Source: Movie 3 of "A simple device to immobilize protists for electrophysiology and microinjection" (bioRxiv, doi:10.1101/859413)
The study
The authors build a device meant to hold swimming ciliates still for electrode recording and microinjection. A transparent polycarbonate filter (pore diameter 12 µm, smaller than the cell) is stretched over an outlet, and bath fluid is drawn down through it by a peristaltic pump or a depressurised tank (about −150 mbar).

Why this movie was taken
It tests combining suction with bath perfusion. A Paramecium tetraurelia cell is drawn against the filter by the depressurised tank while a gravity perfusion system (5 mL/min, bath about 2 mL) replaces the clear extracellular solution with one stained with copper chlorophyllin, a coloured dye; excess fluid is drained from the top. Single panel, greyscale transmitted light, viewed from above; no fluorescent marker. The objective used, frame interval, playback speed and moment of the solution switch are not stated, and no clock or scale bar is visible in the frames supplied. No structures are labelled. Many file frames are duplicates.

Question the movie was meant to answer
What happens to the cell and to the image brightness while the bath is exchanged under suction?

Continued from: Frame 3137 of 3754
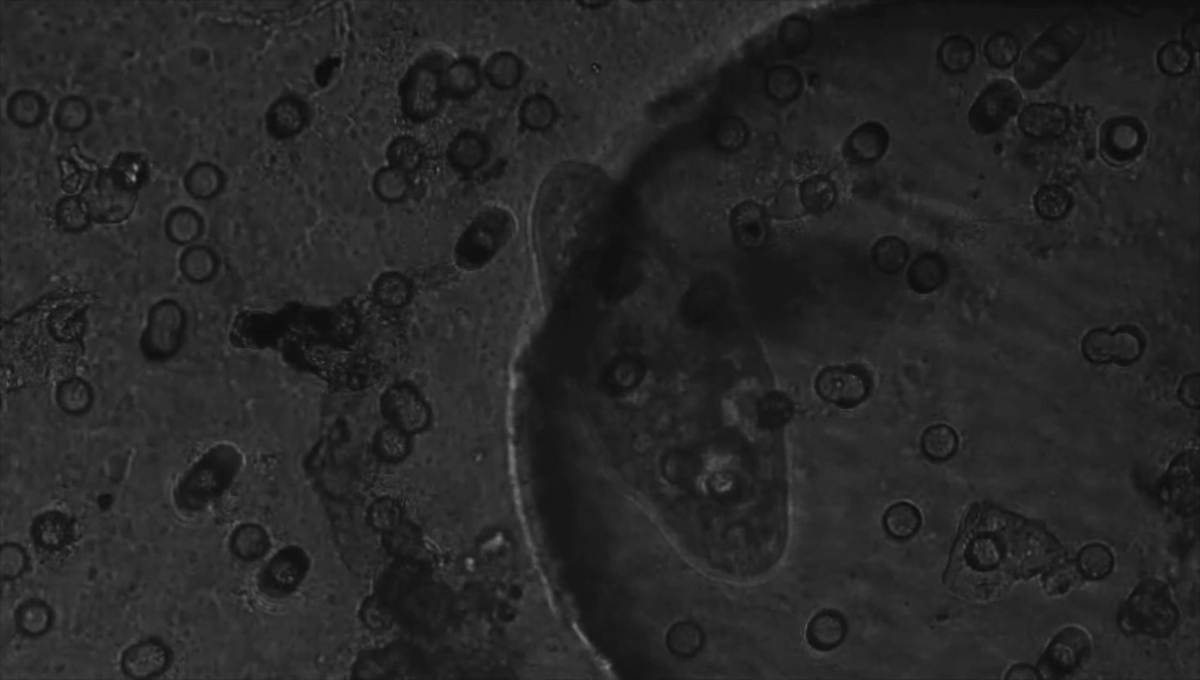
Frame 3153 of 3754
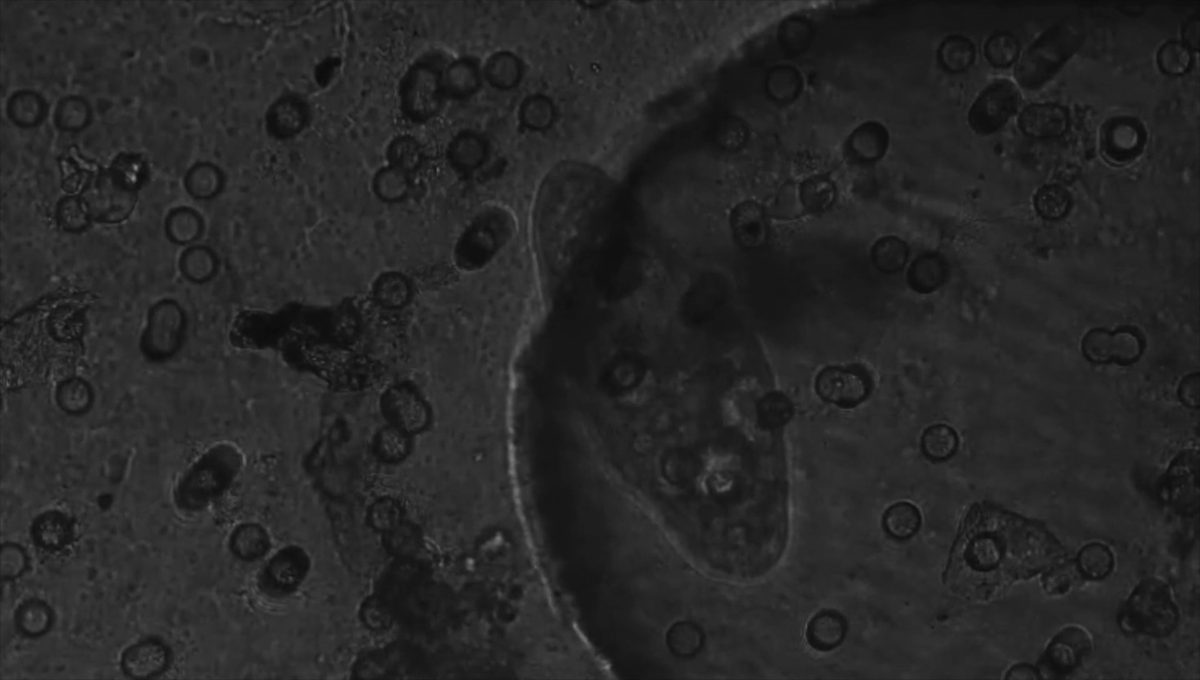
The Paramecium stays held without visible displacement. The end beyond the rim keeps its extended posture and the tip over the outlet keeps its place against the pores. The slight outward creep therefore does not continue here, and suction still balances whatever push the unresolved cilia may exert.

Inside, the compact bright cluster stays where it was. A few small, pale vesicles between it and the rim look marginally more distinct, which could be slow cyclosis carrying them into focus, but the change is too slight to count as evidence for it. No contractile vacuole is seen filling or collapsing.

The particles and flakes on the filter stay put, and the bath shows no clear further darkening. That is compatible with chlorophyllin nearing a plateau, though so short a stretch, in a file with duplicate images, cannot establish one. The cortex remains smooth, without visible rupture in the dyed solution.

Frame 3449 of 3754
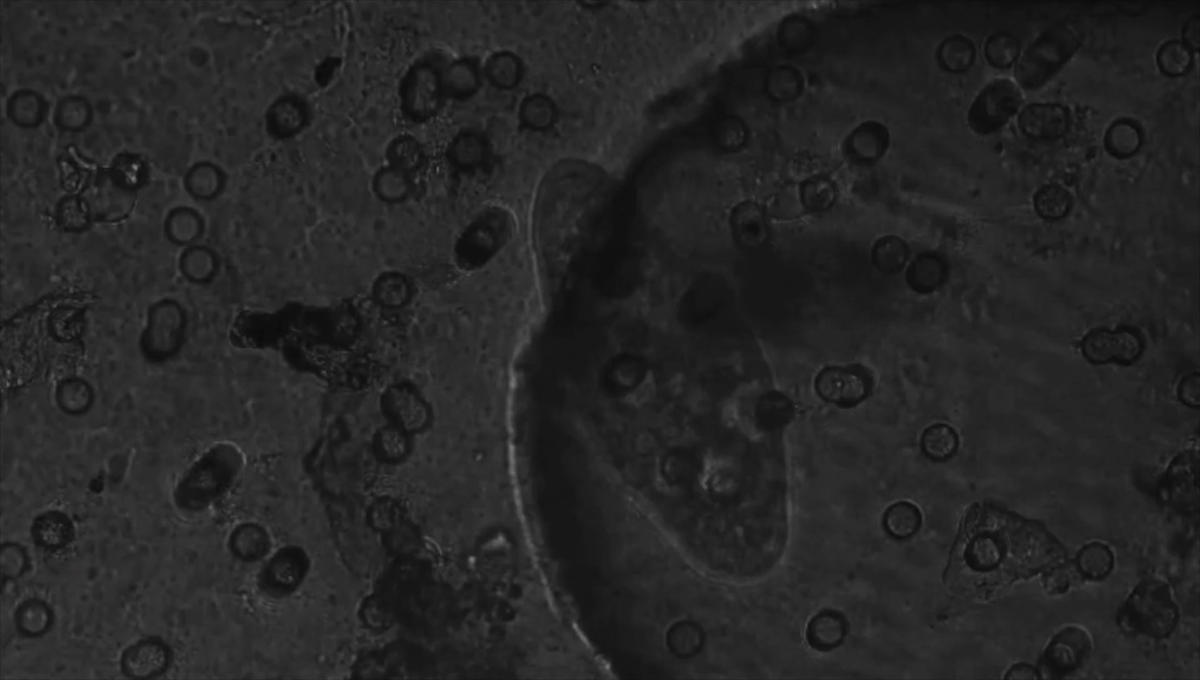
The Paramecium remains held, with only local changes in its contents. Over the outlet, the compact bright cluster gradually dims and loses its sharp folds without leaving its pore, while pale vesicles between it and the rim spread and regroup around pores that stay put. In the end beyond the rim, coarse granules persist for most of the interval, then become fewer late on. Net movement is small, typically under a tenth of a pore width, so these changes could come from slow local movement or a slight focus change and do not show cyclosis. No contractile vacuole cycle is seen.

That end holds its extended posture, and the far tip draws back only marginally, so the earlier slide has not resumed appreciably.

Beside the cell, bright material in one pore over the outlet disappears while fine particles gather on others. Residual flow through the filter probably rearranges this debris, without disturbing the cell.

The bath darkens by roughly another 4% over this longer stretch, over both support and outlet. Chlorophyllin may therefore still be rising slowly, although a small lamp drift would look the same, so a full plateau is not shown. The cortex remains smooth, without visible rupture.

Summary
Fluid drawn through the filter pores holds the Paramecium down, probably more firmly over the outlet than beyond its rim. No clock is visible, so times are file frames. The bath stayed pale until about frame 860, while the free end beyond the rim drew back slightly and its contents jostled in place. Chlorophyllin then probably arrived: the bath darkened steeply and somewhat unevenly to about 1330, then more slowly to about 2000, with only small changes later. The free end made its largest extension from about 900, withdrew from about 1150, twitched outward near 1645, pulled in its flank suddenly near 2465 and broadened and extended again after 2590. The part over the outlet shifted slightly toward the open filter near 900 and narrowed from about 2190, with a brief re-widening near 2465. Particles and flakes settled on the filter without dislodging the cell, although it twitched as some arrived near 3020. The cortex looked smooth and unruptured throughout. Ciliary beating was never resolved, so the cell's own contribution to these movements is unknown.

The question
The movie answers the mechanical part clearly: the cell stays held while the image darkens to about a third of its starting brightness. Frames 1, 1065 and 2169 show the pale, intermediate and dark bath; 2569 and 3449 show the cell still in place. The fall starts near 860. Converted to absorbance, about half of the final change is reached by 1180 and nine-tenths by 2000. The overall shape is close to the exponential approach expected of dye mixing into a bath, with early unevenness and a further 4% dimming after 3153. It is not a concentration measurement, because lamp or camera changes are not excluded and no calibration is given. Exchange time in seconds cannot be read. The physiological part is only partly answered: the cell shows no gross damage, but ciliary activity, membrane potential and dye uptake are not shown.

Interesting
First, the contents hardly circulate. Granules near the far tip keep their places for well over a thousand frames, and most bodies move only a small fraction of a pore width between notes. Suction may have slowed cyclosis: in Paramecium bursaria, pressure arrests cytoplasmic streaming (PMC2131778). I am confident that little circulation is visible, but not of the cause. Tracking labelled food vacuoles at several focal planes, in the same cell before and during suction and with a clock, would test it.

Second, the cell's shape changes near the dye's arrival and later. The free end's largest extension begins about 40 frames after darkening starts, which is suggestive, but smaller movements came before it. The part over the outlet is roughly 10 to 15% narrower in frame 3449 than in 2169. Cytoplasm may have shifted toward the free end, or the cell may have slid, rolled or lost volume. I am confident of the change but not the cause. Three-dimensional volume imaging, with dye-free exchange as a control, would separate these.

Third, I recognised no contractile vacuole cycle. The vacuoles may be out of focus or hidden by pores, or pumping may have slowed. I favour poor visibility, since in P. bursaria the contractile vacuole kept working under a pressure that stopped streaming (PMC2131778). Time-stamped imaging focused on the vacuoles, with bath osmolarity varied under suction, would decide.

